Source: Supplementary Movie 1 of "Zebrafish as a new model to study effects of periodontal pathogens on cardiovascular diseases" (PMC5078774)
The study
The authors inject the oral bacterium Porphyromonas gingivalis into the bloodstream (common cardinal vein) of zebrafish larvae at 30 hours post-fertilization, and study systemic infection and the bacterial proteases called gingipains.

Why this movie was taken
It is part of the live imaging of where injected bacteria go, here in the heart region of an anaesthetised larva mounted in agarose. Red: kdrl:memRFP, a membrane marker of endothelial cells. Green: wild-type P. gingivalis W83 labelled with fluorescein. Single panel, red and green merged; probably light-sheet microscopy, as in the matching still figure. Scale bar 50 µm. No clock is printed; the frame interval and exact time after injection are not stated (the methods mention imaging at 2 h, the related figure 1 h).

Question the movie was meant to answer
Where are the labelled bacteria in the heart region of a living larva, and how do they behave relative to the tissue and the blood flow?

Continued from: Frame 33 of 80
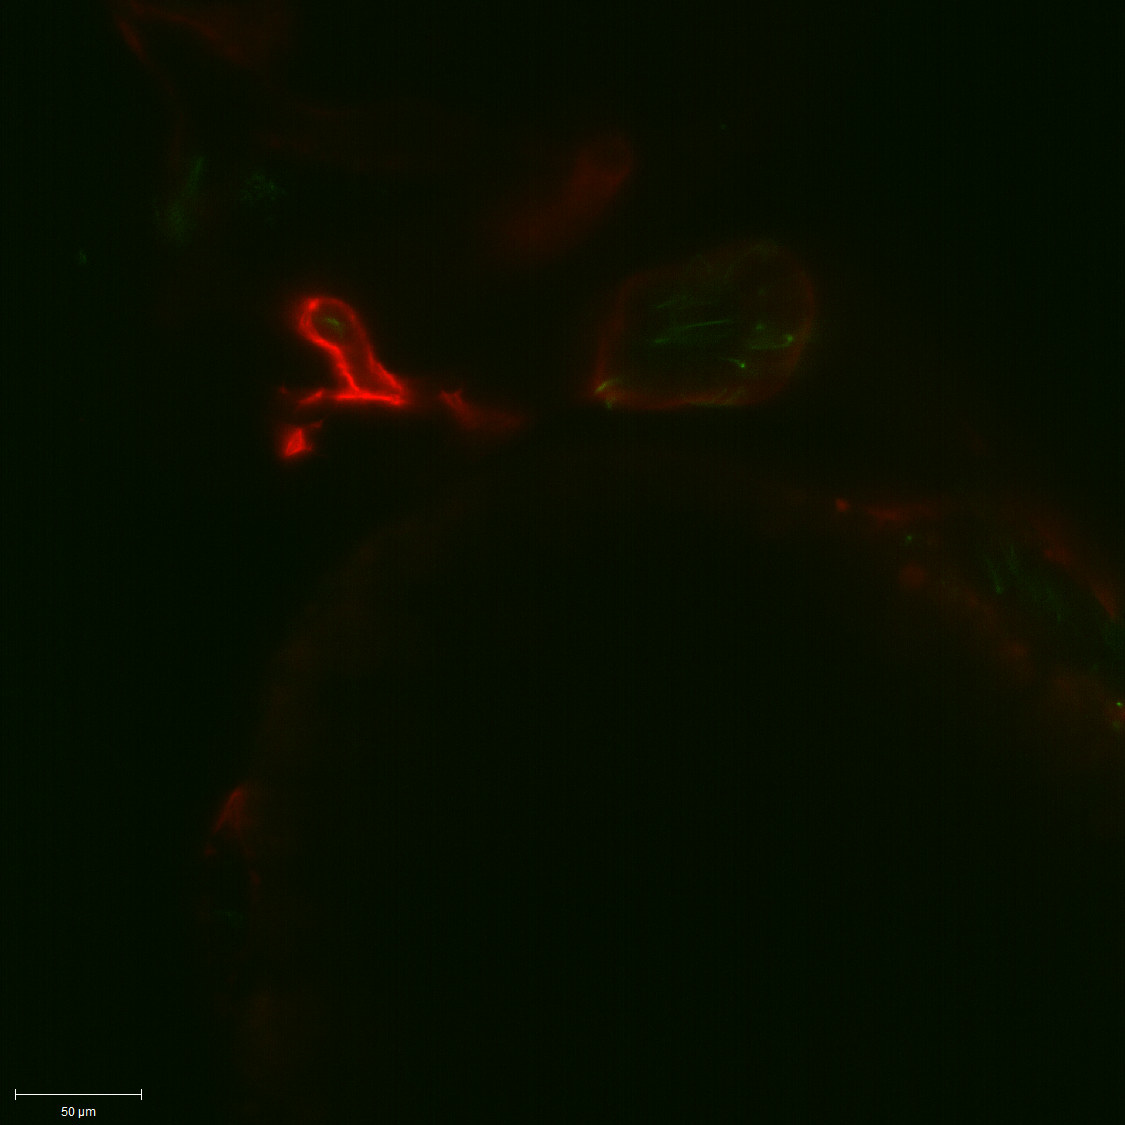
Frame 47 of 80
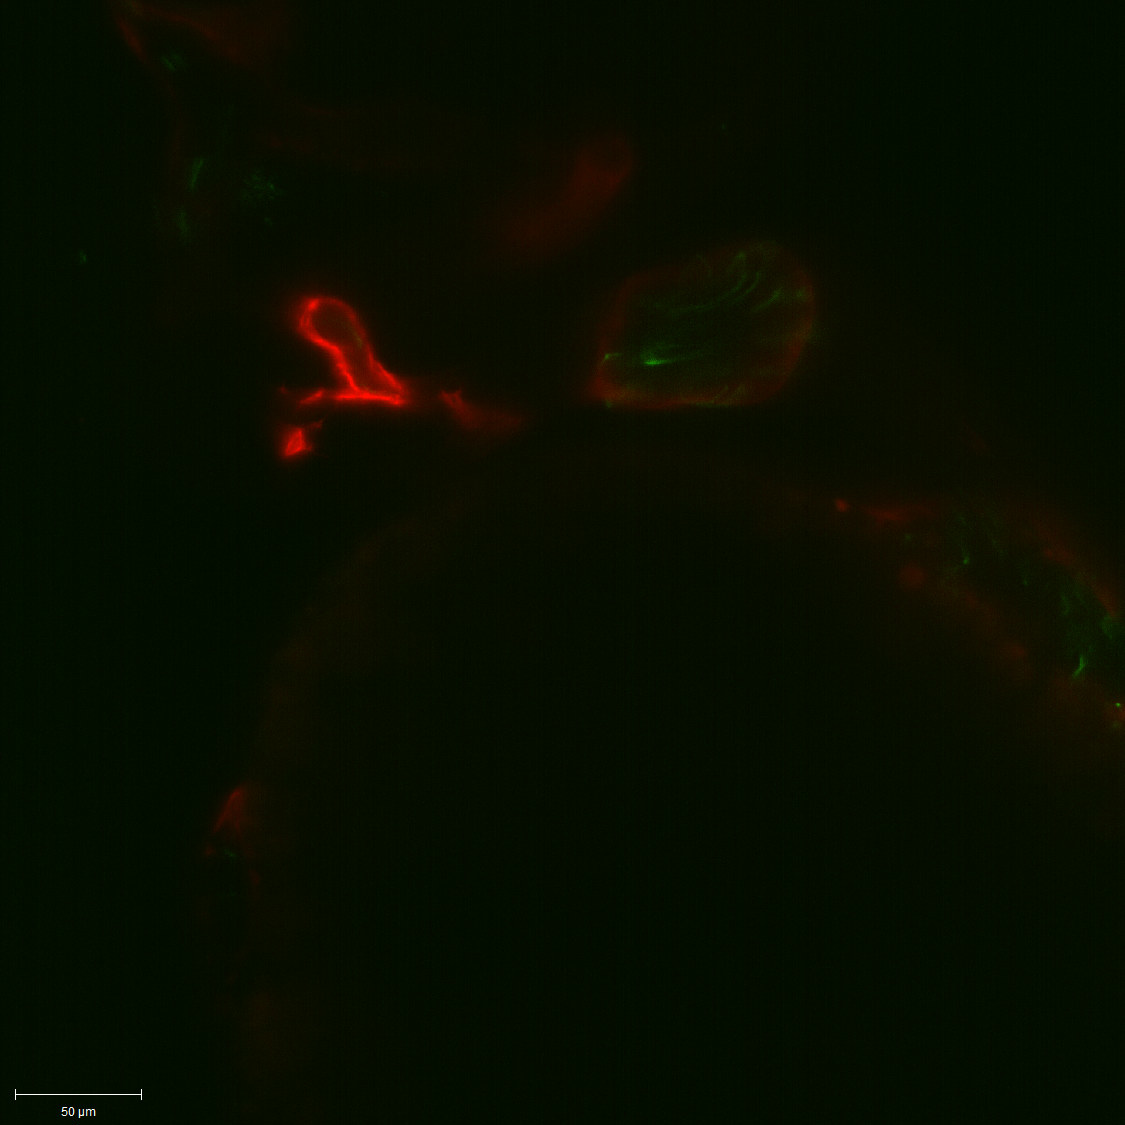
The heart is still filling and emptying, and its endocardium still carries bacteria. In the latest contraction, compact fluorescein spots again lined the folded kdrl:memRFP-labelled wall, from the front cluster up the rear limb, in the same arrangement as in earlier beats. That favours firm retention over gradual wash-off, though not adhesion over uptake.

The chamber collapsed over about two frames, stayed small for three, and then reopened within one frame interval. The reopened outline nearly matches the last filled chamber, and so do curved streaks along the rear of its lower wall, which probably mark bacteria held there. The rest of the pattern has changed: the two rear spots are gone, curved streaks lie nearby, and a bright tailed spot sits inside the front corner. These are probably bacteria that entered with the blood, although wall speed or a shifted section could contribute.

Bacteria keep passing through the vessel in front of the heart. During the latest collapse a bright streak appeared at the end nearest the heart, and only faint curved streaks remain, lying farther along the vessel. Fluorescein in the yolk channel is again redistributed, showing that the blood is not cleared; the small retained spot there is still in place but dimmer.

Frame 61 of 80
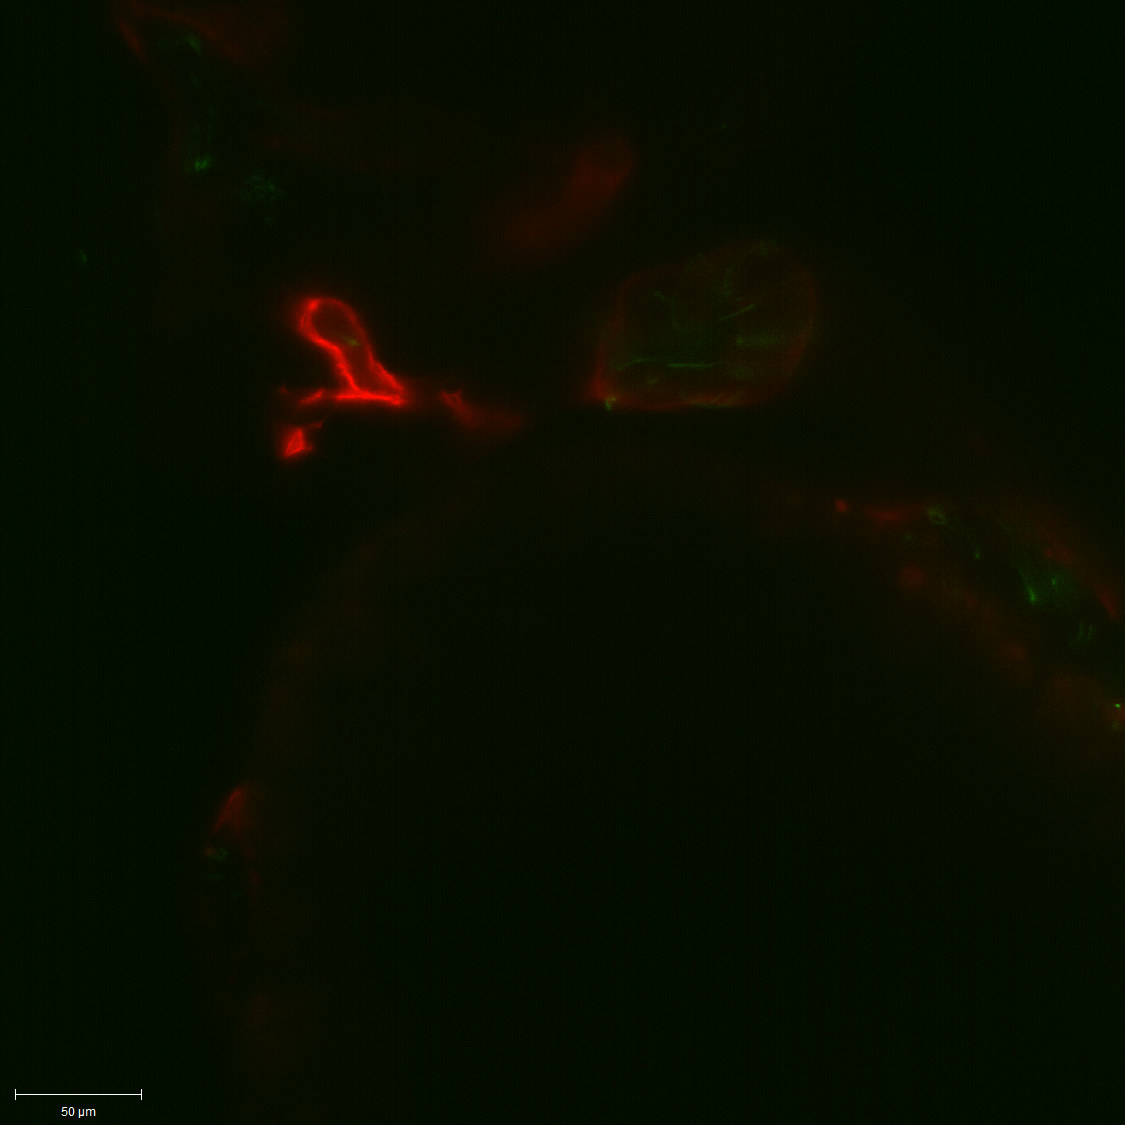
The endocardium is still holding the same population of bacteria after more beats, while other bacteria travel through the vessels. In the latest collapse, compact fluorescein spots again lined the folded kdrl:memRFP-labelled wall from the front cluster up the rear limb. The chamber then reopened within one frame interval to almost its former outline, with a small cluster still at the nearly stationary front lower corner.

The streaks, up to about 20 µm long, do not match those in the last filled chamber, and its bright tailed spot is not recognisable. That spot was probably passing in the blood, so individual streaks in the open chamber are poor evidence of attachment.

A strong fluorescein pulse entered the bright vessel in front while the chamber was collapsed. The streak first lay at the end nearest the heart, then farther along, and a small spot now remains farther still, about 10 µm on from the last position. The beat before gave a similar sequence. Taken in recorded order, this suggests flow away from the heart, fed by ejection, so the vessel is probably arterial. Bright signal in the yolk channel has redistributed again, so bacteria still circulate, while the small retained spot there has dimmed further.

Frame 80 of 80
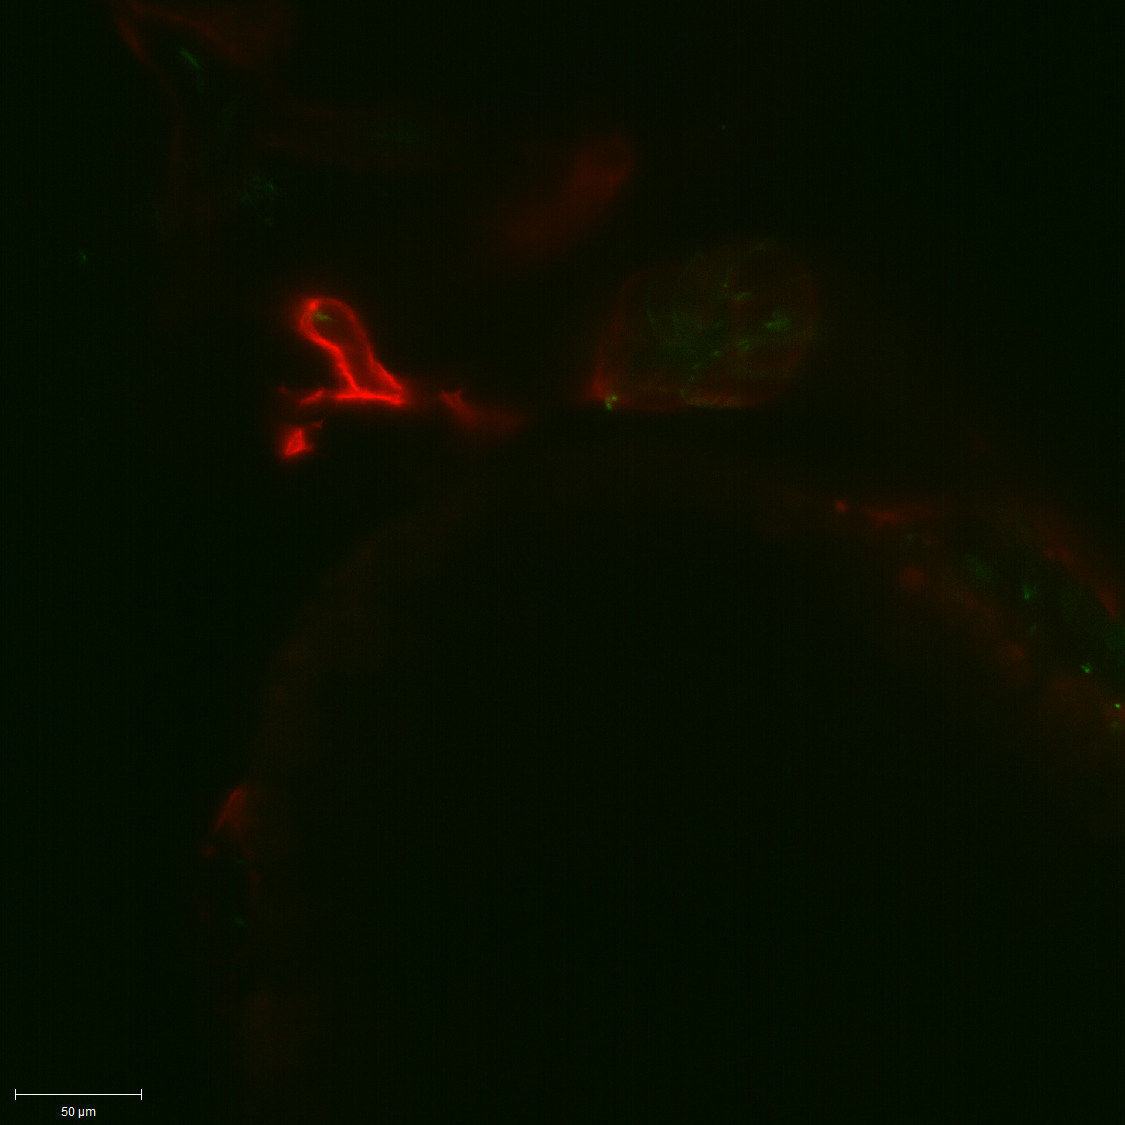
The endocardium still holds its bacteria at the end of the movie, after 17 contractions, while others keep circulating. Just before the latest collapse, fluorescein streaks fanned toward the chamber's rear much as they did before the first one. They then condensed into the familiar row of spots along the folded kdrl:memRFP-labelled wall. This pattern recurs with each contraction, so many of the streaks in the fan are probably wall-bound bacteria smeared by the moving wall. The last full collapse shows the same eight spots, at nearly unchanged brightness, as the first.

The chamber has now reopened within one frame interval to nearly its former outline. The front cluster remains sharp and a patch persists along the lower wall, while several short spots lie obliquely across the chamber. Their arrangement matches no earlier open chamber closely, so they are probably mostly bacteria in blood.

In the vessel in front, a small spot has a new position. In the yolk channel, the retained spot has not moved but has faded to about a third of its early brightness as its neighbours redistribute. Other stationary spots have not faded as much, so it may be leaving the section or losing bacteria. The movie thus supports both circulating and wall-retained bacteria, but cannot separate adhesion from uptake or show whether they are alive.

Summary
The larval heart pumps blood carrying P. gingivalis, and some bacteria stay in the lining of one chamber. The chamber contracts 17 times in 80 frames, very regularly, once every 4.6 frames if each beat was sampled directly. From frame 1 to 3 its endocardium collapses from an open sac into a folded band, stays folded until about frame 5, and has reopened by frame 6. This repeats to the end.

Two populations separate by beat phase. At full collapse, the same eight or so fluorescein spots return to within about 2.5 µm from frame 4 to frame 78, with no clear change in brightness, so they are held by the wall. Streaks that fan out during contraction also recur and are largely these wall-bound cells in motion. Streaks in the open lumen do not recur, so most are probably carried by blood. Bacteria also enter the vessel in front repeatedly, mostly while the chamber is folded (for example frames 7 to 9, 45 to 46 and 59 to 60). One retained spot in the yolk channel fades to about a third of its brightness.

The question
The movie answers most of this for one plane. Labelled bacteria lie at the endocardium of the beating chamber, in its blood, in the probable venous channel along the yolk, and in vessels in front and toward the head. Some move with the wall: frames 4, 36 and 78 show the same spots along the folded endocardium. Others travel with blood, as shown by changing lumen streaks (frames 6, 33, 47) and by frames 59 to 61, where signal shifts along the front vessel away from the heart. Direction there assumes frames follow in true order; speed is unknown without the frame interval.

The movie cannot separate adhesion from uptake by endothelium or phagocytes, or show viability. In other larvae injected at the same age, wild-type W83 gave about three-fold less acidified-phagosome signal at 2 h than a gingipain-lacking strain [PMC11801703], so phagocytosis is possible but probably limited. Whether the chamber is atrium or ventricle is not settled.

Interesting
1. The wall-held spots survive 17 contractions without visible loss or gain, and the front lower corner, which moves least, keeps the largest cluster. Low wall motion or shear might favour retention, or a junction between chambers might trap bacteria. I am confident of the persistence, unsure of the cause. Inert beads, flow mapping, gingipain mutants and a macrophage reporter would separate the possibilities.

2. The chamber may be the ventricle. A blurred kdrl:memRFP patch on the yolk-channel side brightens each time it collapses, as a filling neighbour might, and bacteria reach the front vessel mainly while it is folded. I am sure of the timing, not of the identity: the patch could be tissue pulled toward the section, and undersampled beats could distort the order. It stays folded for about half the cycle and reopens faster than it collapses, which has the same caveat. Fast volumetric imaging with a chamber-specific marker would test it.

3. A patch of fluorescein puncta near the head vessels stays fixed in the frames compared, with little brightness change over all 80, while streaks in the nearby vessel change. It could be bacteria arrested or engulfed outside the heart, or autofluorescence. I am confident it is stationary, not that it is bacterial. Uninjected controls, a second bacterial label and phagocyte markers would decide.

